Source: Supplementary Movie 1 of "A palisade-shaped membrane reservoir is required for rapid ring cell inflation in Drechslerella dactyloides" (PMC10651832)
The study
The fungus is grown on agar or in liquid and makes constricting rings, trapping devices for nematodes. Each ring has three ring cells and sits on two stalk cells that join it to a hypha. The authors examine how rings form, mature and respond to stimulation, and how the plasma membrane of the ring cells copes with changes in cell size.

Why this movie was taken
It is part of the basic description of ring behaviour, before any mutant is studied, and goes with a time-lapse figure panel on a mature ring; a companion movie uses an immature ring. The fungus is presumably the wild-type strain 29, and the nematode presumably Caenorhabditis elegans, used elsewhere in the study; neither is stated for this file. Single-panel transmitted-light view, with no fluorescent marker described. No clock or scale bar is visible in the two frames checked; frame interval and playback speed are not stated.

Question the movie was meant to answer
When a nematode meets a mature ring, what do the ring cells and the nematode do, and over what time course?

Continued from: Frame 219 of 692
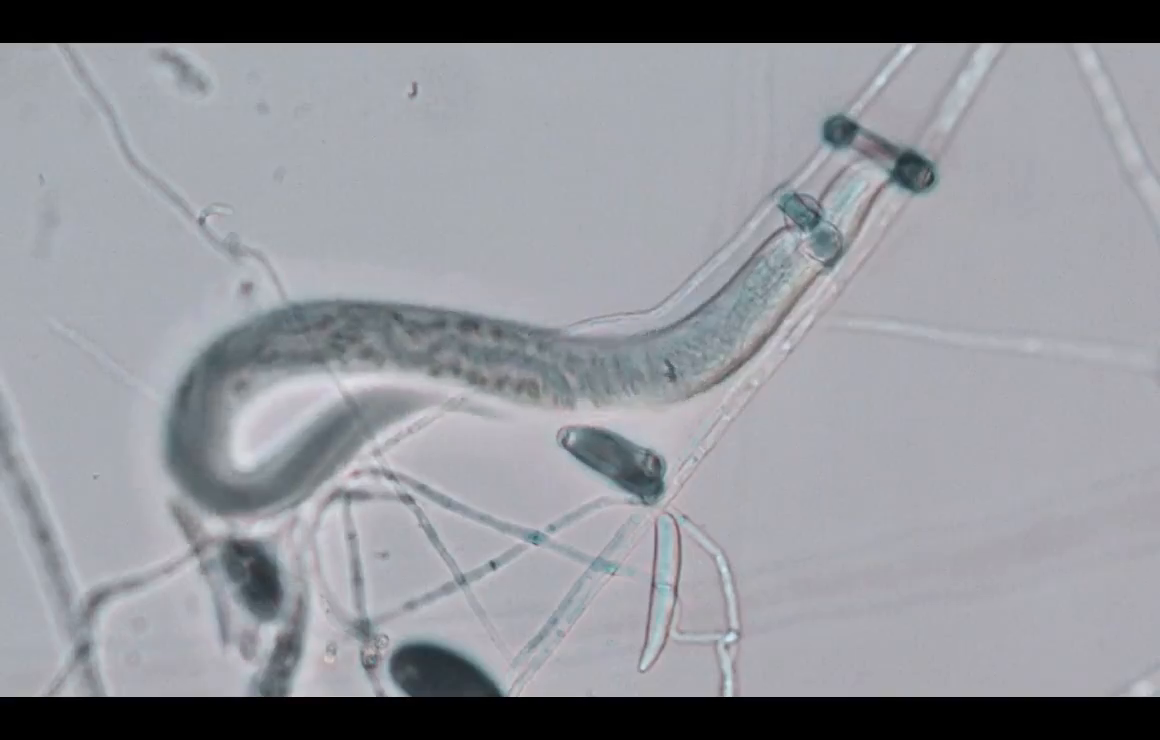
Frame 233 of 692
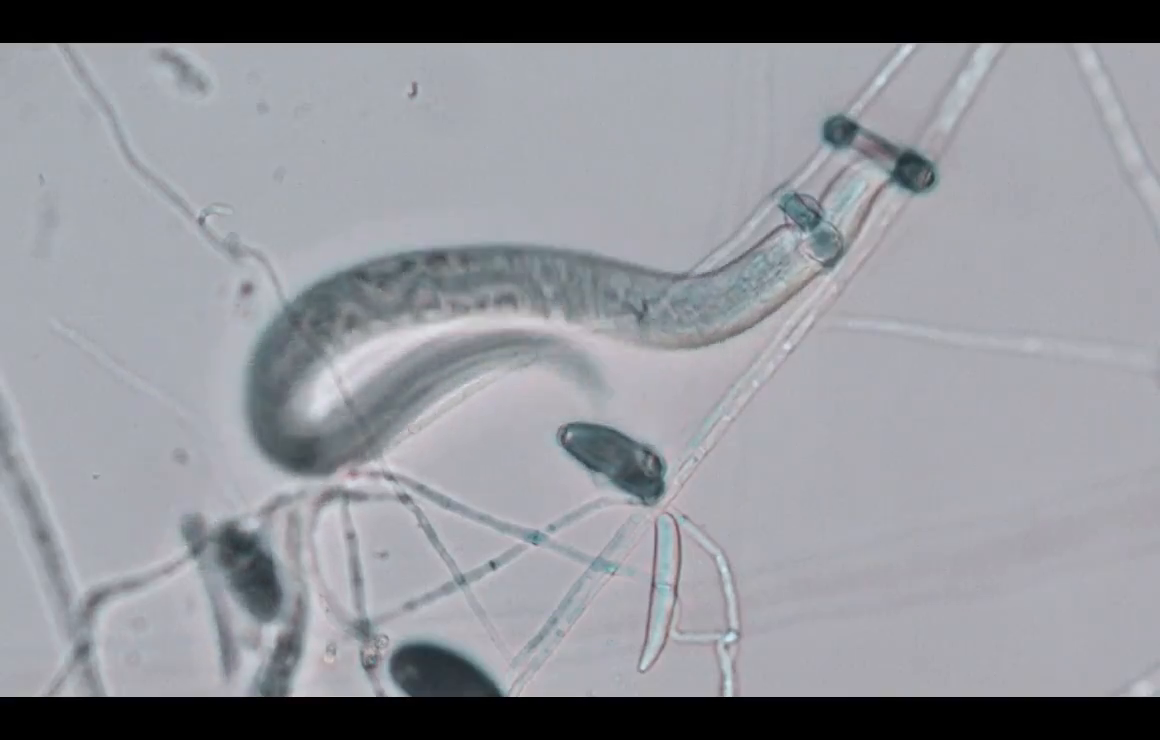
The trapped nematode begins the next half of its backing cycle: as the hairpin travels forward toward the ring, the tail bends the opposite way. The tail stretches out first, then its tip hooks away from the midbody. The hairpin moves gradually at first and fastest at the end. Muscles on one side of the tail have probably relaxed while those opposite contract, so tail motor control still appears to alternate well after the ring fired.

At the held end, the trough moves closer to the ring and the neck curves more tightly, yet the probable pharyngeal mark gains no clear distance. The ring cells remain swollen and pale, holding against this cycle too. The folds behind the mark weaken while the mark stays recognisable, which again fits reversible buckling, though tilt may contribute.

The blunt process beside the septate-looking oval reappears as the body lifts away, so it was probably pressed aside, flexible but still anchored rather than loose.

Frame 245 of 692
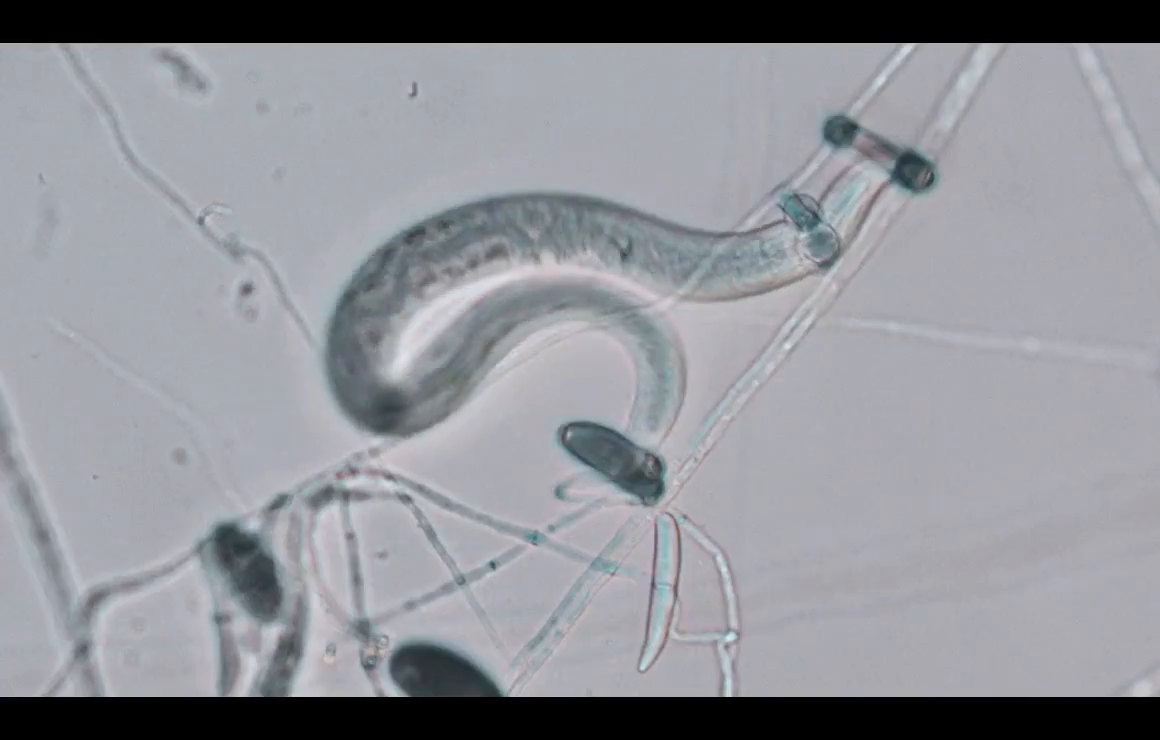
The trapped nematode drives its backing wave another step along the body and builds the next bend behind it. The hairpin moves toward the ring and tightens, while the tail's opposite bend deepens into a full hook, giving the worm an S shape. Muscle contraction therefore still alternates between the two sides of the body, in tail-to-head order. The advance is stepwise: an early movement, almost none, then a final jump, although repeated video frames could mimic the pause.

At the held end, the trough moves close to the ring and the neck swings, tilting the ring slightly with it, yet the probable pharyngeal mark stays at about the same distance. The ring cells remain swollen and pale, so they hold their turgor as the load changes direction. Transverse folds behind the mark sharpen while the mark stays clear, again fitting buckling.

The tail reaches the dark oval at about frame 237, and its fine, curved tip emerges on the other side. It has passed either beneath the oval or, if this is a ring seen obliquely, through its lumen. The oval stays dark and unswollen, so this contact has not fired it if it is a ring.

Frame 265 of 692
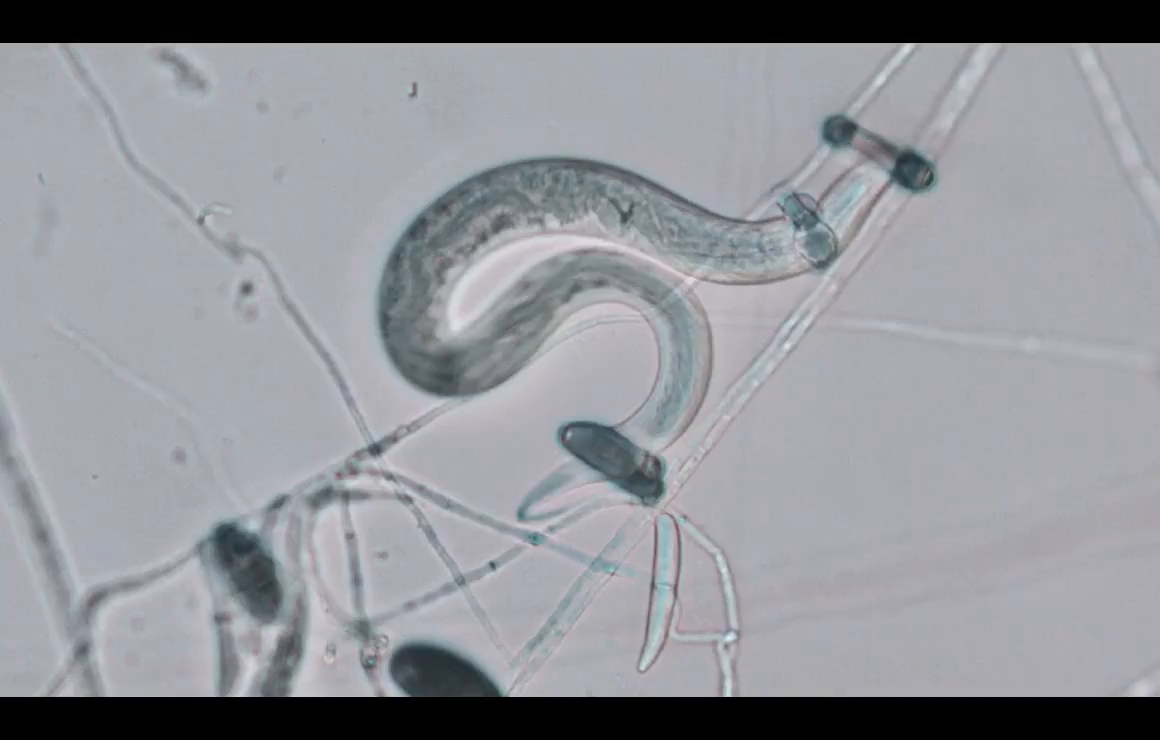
The trapped nematode keeps its backing wave moving toward the ring, and its tail slides farther past the dark oval as the wave travels. The hairpin moves steadily toward the clamp, a little faster at the end, and its inner gap opens. The tail hook behind it broadens, and the fine tip emerges farther beyond the oval. With the head held, muscle contraction cannot become backward crawling, so it goes into reshaping the free body and reaching with the tail.

At the clamp, the neck curves more sharply and fine oblique creases run toward the ring, while the probable pharyngeal mark stays at about the same distance. The transverse folds behind the mark become less distinct as the strain shifts toward the neck. The ring cells remain swollen and pale.

The oval stays in place while the tail lengthens on its far side, so the tail may well be threading the lumen of an obliquely seen ring rather than passing beneath a spore. The oval has not swollen or paled, so there is no sign of a second firing.

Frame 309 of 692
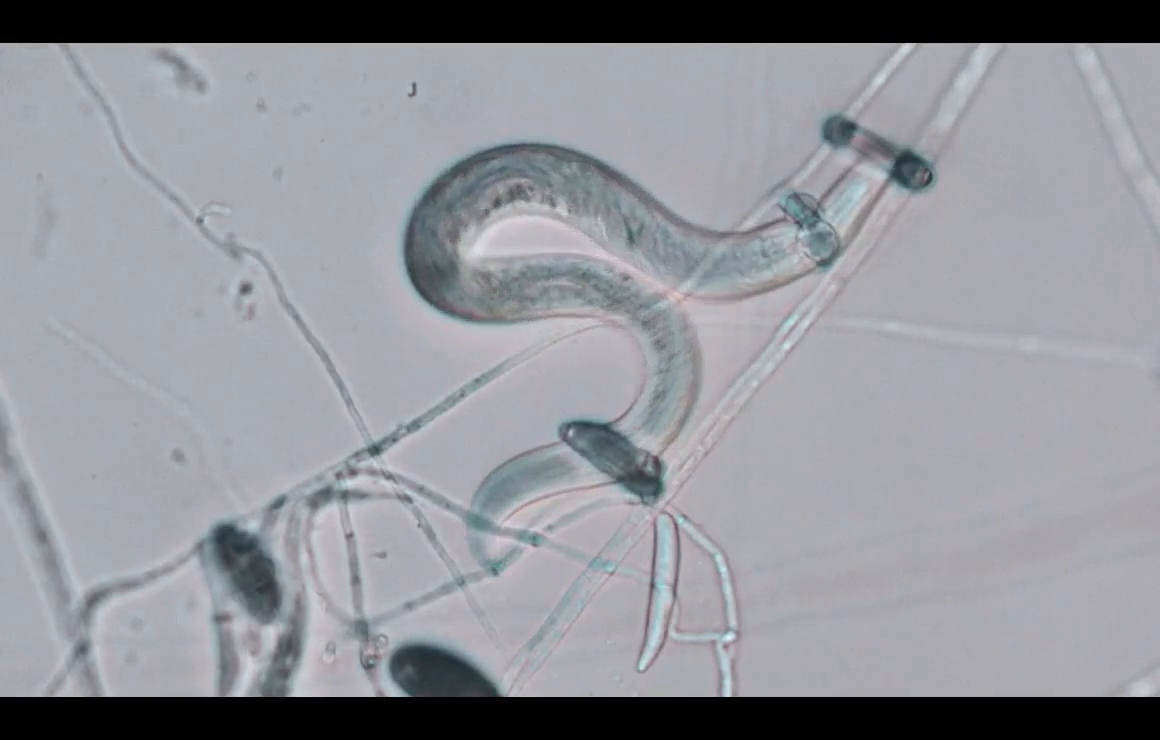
The trapped nematode keeps backing, and its tail now seems to run well through a second ring. The tail slides progressively farther beyond the dark oval and a thicker part of the body reaches it, while the oval crosses the tail like a band and stays in place. An obliquely seen ring with the tail through its lumen explains this better than the tail passing beneath a spore, though overlap is not fully excluded. The oval stays dark without swelling, so sliding contact has probably not reached the trigger; a tapering tail may still fit loosely.

The hairpin shifts toward the head, mostly early on, and the emerging tail curves the opposite way from the hook before it, so muscle activity still alternates. At the fired ring, the cells remain swollen and pale, and the probable pharyngeal mark gains no clear distance. Transverse folds appear on the tail-side bend only at the end, as that mark blurs, so a focus change probably contributes.

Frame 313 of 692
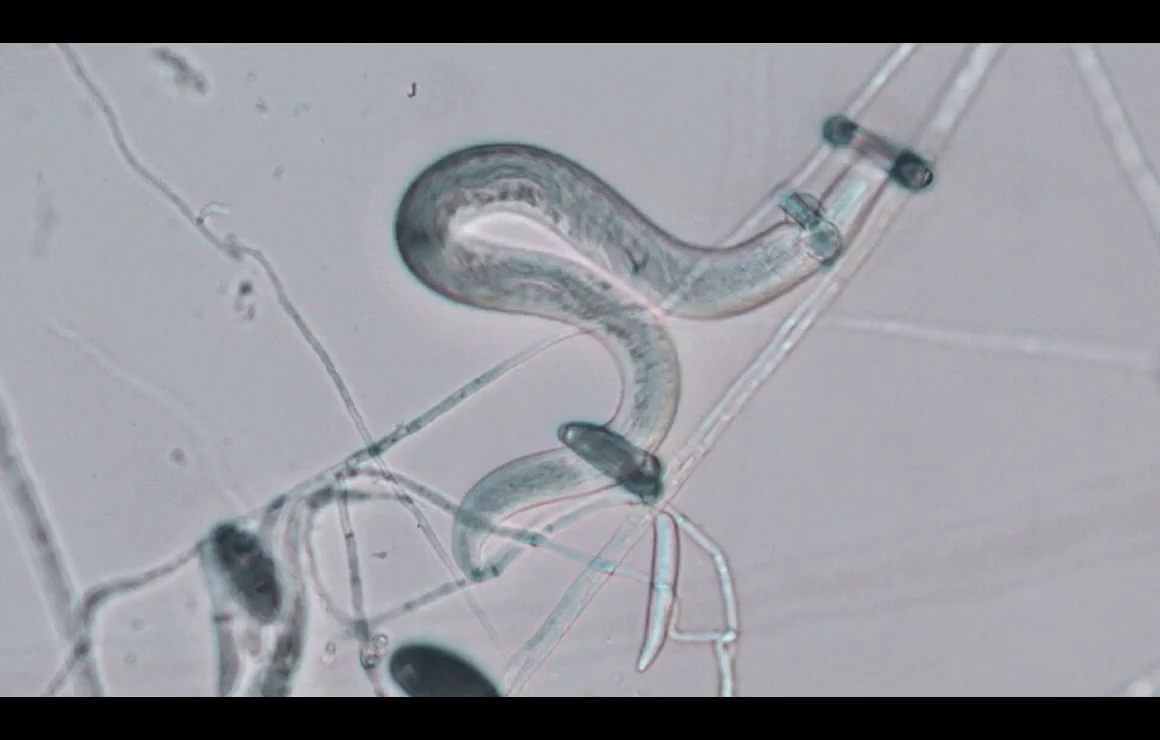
The trapped nematode makes a short, quick flexing movement, with its tail still running through the probable second ring, which has not fired. After almost no change, the hairpin's limbs close together, the bend toward the tail shifts sideways, and the neck sags more deeply beside the fired ring. The tail curves a little farther beyond the oval. This could be slight backward sliding, but bending of the emerged part would look much the same.

The oval stays in place as the body on both sides shifts, as expected of an anchored ring acting as a guide. Its cells remain dark and narrow, with no clear pinch of the cuticle, so any friction has still not visibly triggered it. The fired ring tilts slightly with the neck, and its cells stay swollen and pale.

The regular folds on the tail-side bend give way to granular internal tissue as the probable pharyngeal mark sharpens, again favouring focus over buckling.

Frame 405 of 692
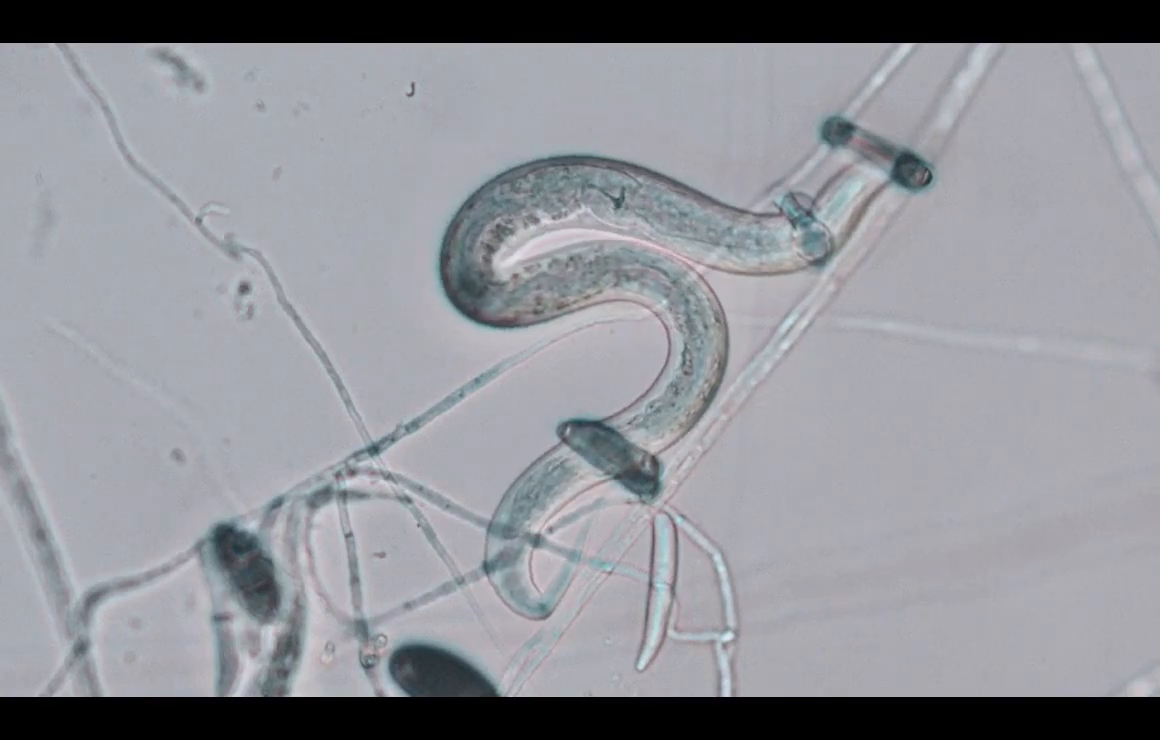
The trapped nematode resumes backing after a brief lull, feeding more of its tail through the probable second ring, still without firing it. It hardly moves at first; then the neck straightens, the hairpin shifts toward the head, and the bend behind it deepens. The tail slides farther beyond the oval and curls into a hook with its tip turned back. This extra emerged length suggests real sliding rather than bending alone, and the neck's slack was probably part of its source, since the fired ring holds the front.

A wider part of the body now reaches the oval, so contact is probably firmer. The oval nevertheless stays dark and narrow, without a visible pinch in the cuticle: the load may be below threshold, or the ring may be slow or not competent.

The internal mark sharpens into a branched shape near the body's midline, strengthening its identity as the pharyngeal grinder. It stays about as far from the fired ring, whose cells remain swollen and pale.

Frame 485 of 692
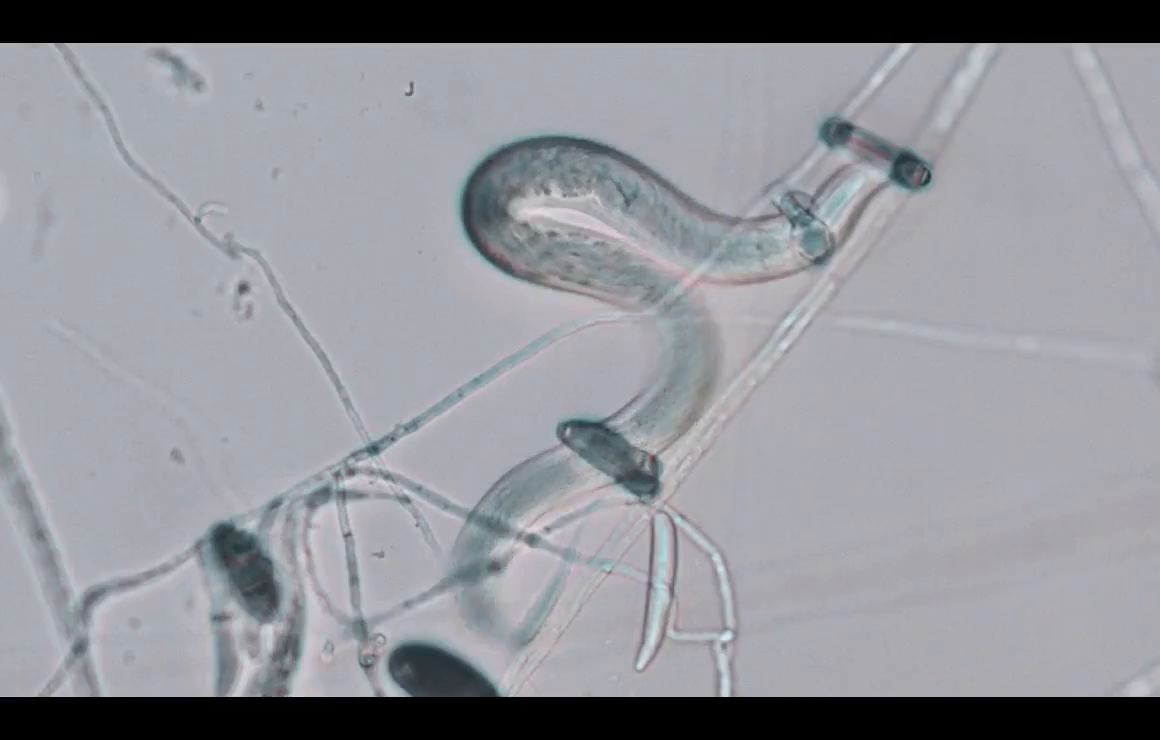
The trapped nematode keeps backing its tail through the probable second ring, then breaks into a sudden thrash. At first the hairpin moves gradually toward the head and the neck sags, while a longer, thicker stretch of tail emerges beyond the oval. The hairpin then eases back slightly, yet the tail keeps its extra length, which supports real sliding rather than bending alone. After a near pause, the midbody and tail blur together while both rings stay sharp, so this is fast movement, not refocusing. Strong muscle contraction therefore persists on both sides of the oval.

A thicker part of the body now slides and jerks within the oval, probably the strongest load on it so far. Its cells nevertheless remain dark and narrow with no clear cuticle pinch, so any trigger has not yet produced visible swelling. The fired ring stays swollen and pale, holding the front despite a small shift of the grinder toward it, which probably reflects neck bending rather than renewed entry.

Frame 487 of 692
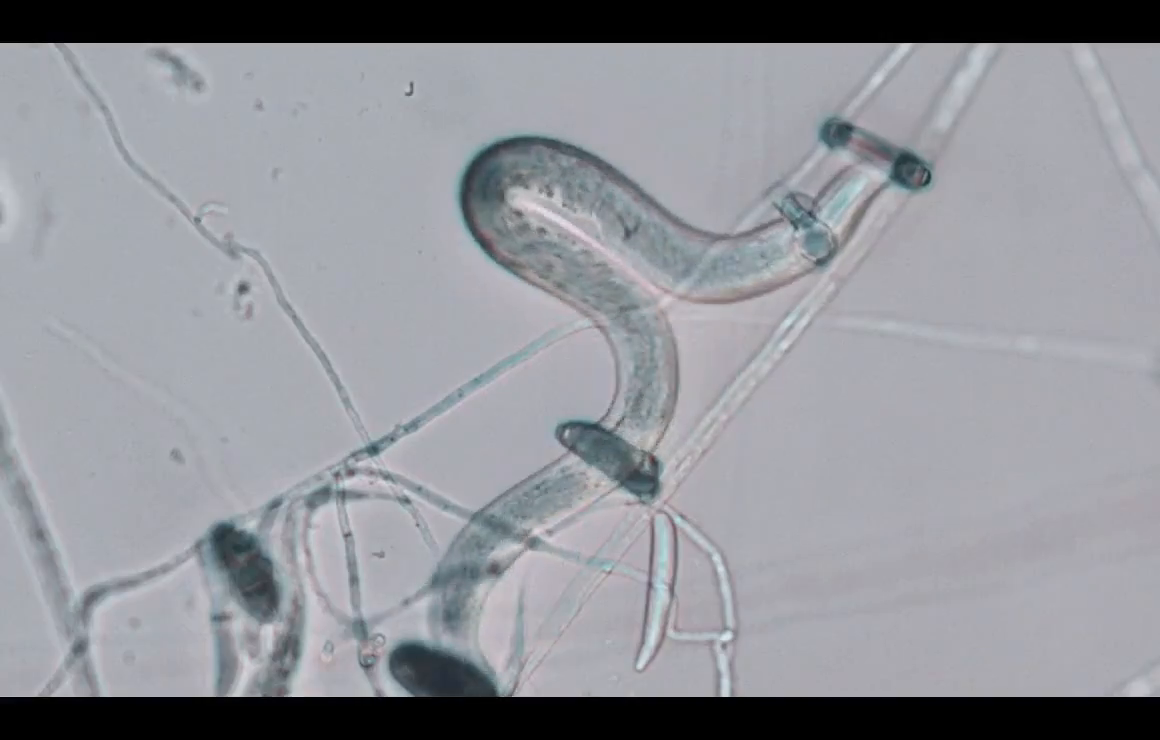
The nematode finishes a fast thrash stroke against both rings, and the second still does not fire. The midbody between the hairpin and that ring snaps sideways, away from the thick hypha, and changes from smeared to sharply outlined, so the stroke has probably slowed near its end. Body-wall muscles there must be contracting strongly on one side. The neck sags in the same stroke, while the grinder stays about as far from the fired ring, whose cells remain swollen and pale.

Beyond the second ring, the tail bend swings outward and reaches another dark oval farther along. More of the tail may have slid through, but an opening hook would look similar over so short a time.

The second ring hardly moves as the body pivots within it, so its inner face probably takes a sudden sideways load. Its cells stay dark and slender, without a clear pinch in the cuticle; a delayed response remains possible.

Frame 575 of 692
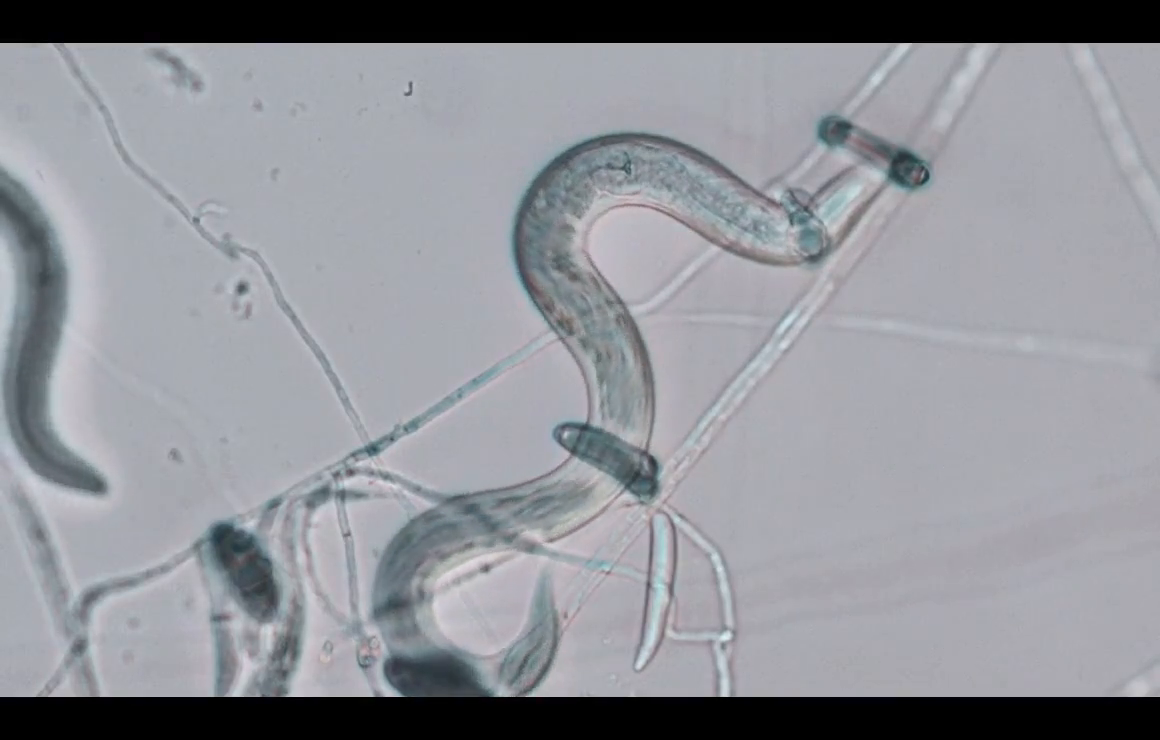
The trapped nematode pauses after its thrash, then makes its clearest backward slide yet through the probable second ring, which still does not fire. The hold is nearly motionless. Then the neck straightens, and the hairpin opens and moves toward the fired ring. Much less body now lies between the two rings, while more has emerged beyond the second, so this is real sliding rather than bending alone. The slack came from the hairpin: the grinder stays about as far from the fired ring, whose cells remain pale and swollen.

A thicker stretch of body now fills the second ring, yet its cells stay dark and narrow. That makes a delayed response to the earlier thrash less likely; the ring may be incompetent, or the load below threshold. The tail bend lies across the farther dark oval, but the tip was already clear of it when the bend swung there, so this is probably overlap rather than threading.

Another nematode glides in from the side, reaching no ring, a contrast with the captive, whose bending cannot carry its held head away.

